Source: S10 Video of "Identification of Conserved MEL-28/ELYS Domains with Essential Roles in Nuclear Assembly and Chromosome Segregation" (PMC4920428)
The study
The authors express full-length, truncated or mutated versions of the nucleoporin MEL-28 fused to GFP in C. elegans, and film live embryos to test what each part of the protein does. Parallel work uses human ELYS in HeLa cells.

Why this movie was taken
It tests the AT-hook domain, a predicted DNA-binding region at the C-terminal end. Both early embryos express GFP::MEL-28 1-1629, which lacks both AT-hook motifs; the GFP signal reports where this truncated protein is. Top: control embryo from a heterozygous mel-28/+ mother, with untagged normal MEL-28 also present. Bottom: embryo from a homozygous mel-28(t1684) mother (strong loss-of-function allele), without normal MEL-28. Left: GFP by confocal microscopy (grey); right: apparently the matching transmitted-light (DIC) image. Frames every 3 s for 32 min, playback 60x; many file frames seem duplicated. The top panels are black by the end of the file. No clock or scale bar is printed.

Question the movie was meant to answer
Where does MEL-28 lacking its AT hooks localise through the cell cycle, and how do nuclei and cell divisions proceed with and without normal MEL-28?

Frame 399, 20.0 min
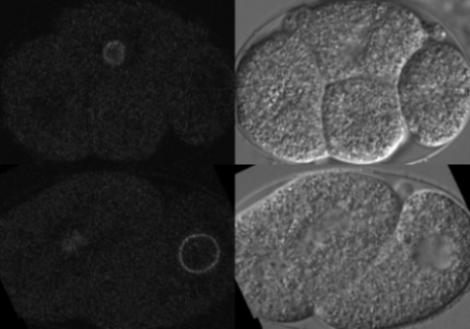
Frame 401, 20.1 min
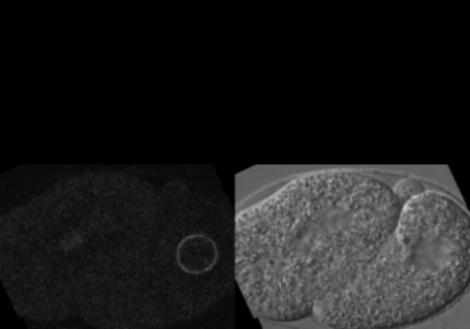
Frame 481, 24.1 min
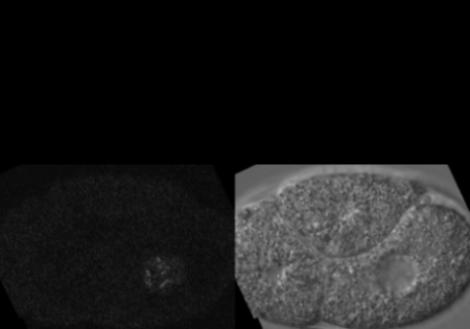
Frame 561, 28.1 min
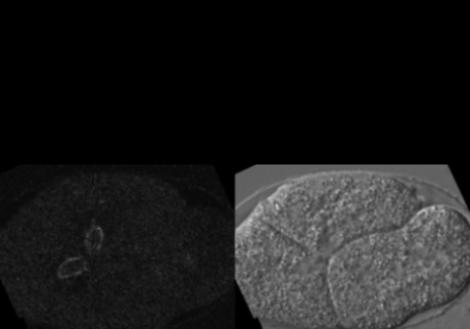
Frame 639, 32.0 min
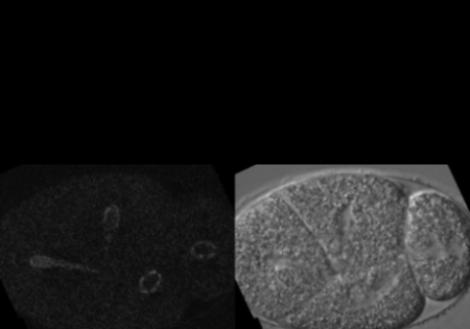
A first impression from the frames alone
The cell that waits longest before mitosis separates its nuclei cleanly, while the cell that enters early from a small nucleus ends up with tethered nuclei. Seen: AB condenses its GFP at about 17 min from a nucleus that stayed small, never shows two clean sets, and yields tethered nuclei. P1 holds an intact, fully enlarged nucleus until about 22 min, forms an orderly plate (25.6-26.5 min), splits into two parallel sets (27.4 min) and yields well-separated nuclei. Established: the replication checkpoint delays P1 more than AB in early embryos. Inference: both nuclei may suffer the same slow import and slow replication, but P1's stronger delay may let it finish before mitosis, whereas AB goes ahead too early. This would be a within-embryo link between checkpoint asymmetry and segregation success.

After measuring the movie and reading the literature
Delayed P1 divides cleanly; AB leaves tethered nuclei
In one worm embryo whose only MEL-28 lacks its DNA-binding tail, the front cell divides from a small, late-formed nucleus and leaves its daughters' nuclei joined by a thread, while the back cell divides about eight minutes later and separates its chromosomes cleanly; the paper already shows this embryo, and whether the waiting causes the clean division is untested.

The cause proposed by the first reader cannot be tested here: there is no replication marker, no DNA marker in the movie, no P1 bridge score after atl-1 RNAi, and one embryo of this genotype.

What is seen, in 1 of 1 embryo, is a real difference between sister cells. P1 shows a GFP rim by 5.5-9 min and grows to a radius of 18-19 px. AB shows a clear ring only near 10.9 min, peaks at 12-13 px, and starts to fill by 12.7 min. Control AB and P1 reach the same size. Focus may explain part of AB's late appearance.

AB condenses as a lumpy mass. Its daughter nuclei reform 24-28 px apart, stay together for minutes, then part to 88 px with a V-shaped thread between them. The thread beats random cytoplasm pairs in 3 of 4 windows and narrowly in the fourth, where 1 of 40 scored as high. An earlier path test missed it. P1 also exceeded the null in two windows, but profiles trace that to rim blur, and no thread is visible. P1 forms an orderly plate, two parallel sets and compact daughters.

Two parts of the first reading are corrected. AB is not early by the clock: it furrows about 17 min after the zygote, against about 12.5 min in the control (movie sheets). And 'no two clean sets' is weak, because control AB shows none in this plane.

The pattern is not universal. The paper finds AB nuclei trapped in 5 of 7 embryos, and its S2A Fig shows an embryo of this genotype with large, round, apparently untethered AB-daughter nuclei. A 1-1744 embryo has a P1 delay of about 5.4 min with a clean AB division. A loop2 mutant shows a similar contrast but with different parental chromosomes in each cell.

The paper reports the trapping, the P1 delay, its partial ATL-1 dependence and bridges. Figs 6A and 6E already show clean P1 products beside AB failure. P1's stronger replication-stress response is established.

What remains is a hypothesis: waiting may let P1 finish. AB's poorer nucleus is confounded with its shorter wait and could suffice alone. The P1 wait lies in interphase, which argues against the spindle checkpoint. I judge this an ordinary, largely reported result with one untested link.

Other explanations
1. Nuclear assembly difference alone (about 0.3). For: P1 has a ring by 5.5-9 min, AB by 10.9 min, and AB never exceeds 13 px radius; the S2A embryo with large round AB-daughter nuclei shows no tether. Against: some of the AB gap may be focus; does not explain P1's ATL-1-dependent wait.
2. Unequal damage from the first division (about 0.1). For: AB chromatin irregular from about 4.6 min; S4 AB fails after a faulty first division. Against: the first anaphase here looks like two parallel sets (movie sheets).
3. AB kinetochore or spindle failure (about 0.1). For: MEL-28 has kinetochore roles; AB nuclei stay 24-28 px apart for minutes. Against: P1 in the same embryo divides cleanly with the same protein.
4. Stronger spindle checkpoint in P1 as the main cause of its wait (under 0.05). Against: the wait precedes interior filling, and AB's filling-to-furrow time (12.7 to about 20 min) is not shorter than P1's (about 21 to 28 min).
5. Focus artefact (under 0.05 for the thread, larger for 'no two sets'). Control AB also shows no paired sets, but the thread beats the cytoplasm null in 3 of 4 windows.

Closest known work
Nearest: PMC4920428 (opened; source). Same: this embryo, AB trapping, P1 delay, ATL-1 dependence, bridges. Left as new: only the AB nuclear size/assembly measurement in one embryo, and an untested link from delay to clean segregation.
PMC5058509 (opened): replication-stress response stronger in P1 than AB; frames as unknown whether that is a developmental difference or unequal handling of first-cycle problems. Differs: timing only in passages read.
PMC2660272 (opened): ATL-1/CHK-1 slows P1; P1 most delayed when replication factors are lost. Differs: no AB-versus-P1 segregation outcome in passages read.
PMC5820297 (opened): incomplete replication gives bridges in C. elegans embryos. Differs: first-division bridges.
PMC5068962 (opened): replication-gene loss specifically lengthens P1 interphase. Differs: timing only.
PMC13104992 (not opened, abstract): NPP-21/TPR and stronger spindle checkpoint in germline cells. Different checkpoint.

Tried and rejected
Threshold segmentation of AB unstable (frames 241-301); replaced by ring fit. Unconstrained path test of the thread failed to find it; replaced by a two-arm ridge search with a random-pair null, where P1 also scored above null in two windows until shown to be rim blur. 'AB enters early' rejected on clock time. 'No two clean sets' rejected as stand-alone evidence. Spindle checkpoint rejected as main cause of P1's wait. S4 rejected as a clean replicate. Seven searches found no paper linking P1 delay to cleaner segregation than AB; this is a limited search.

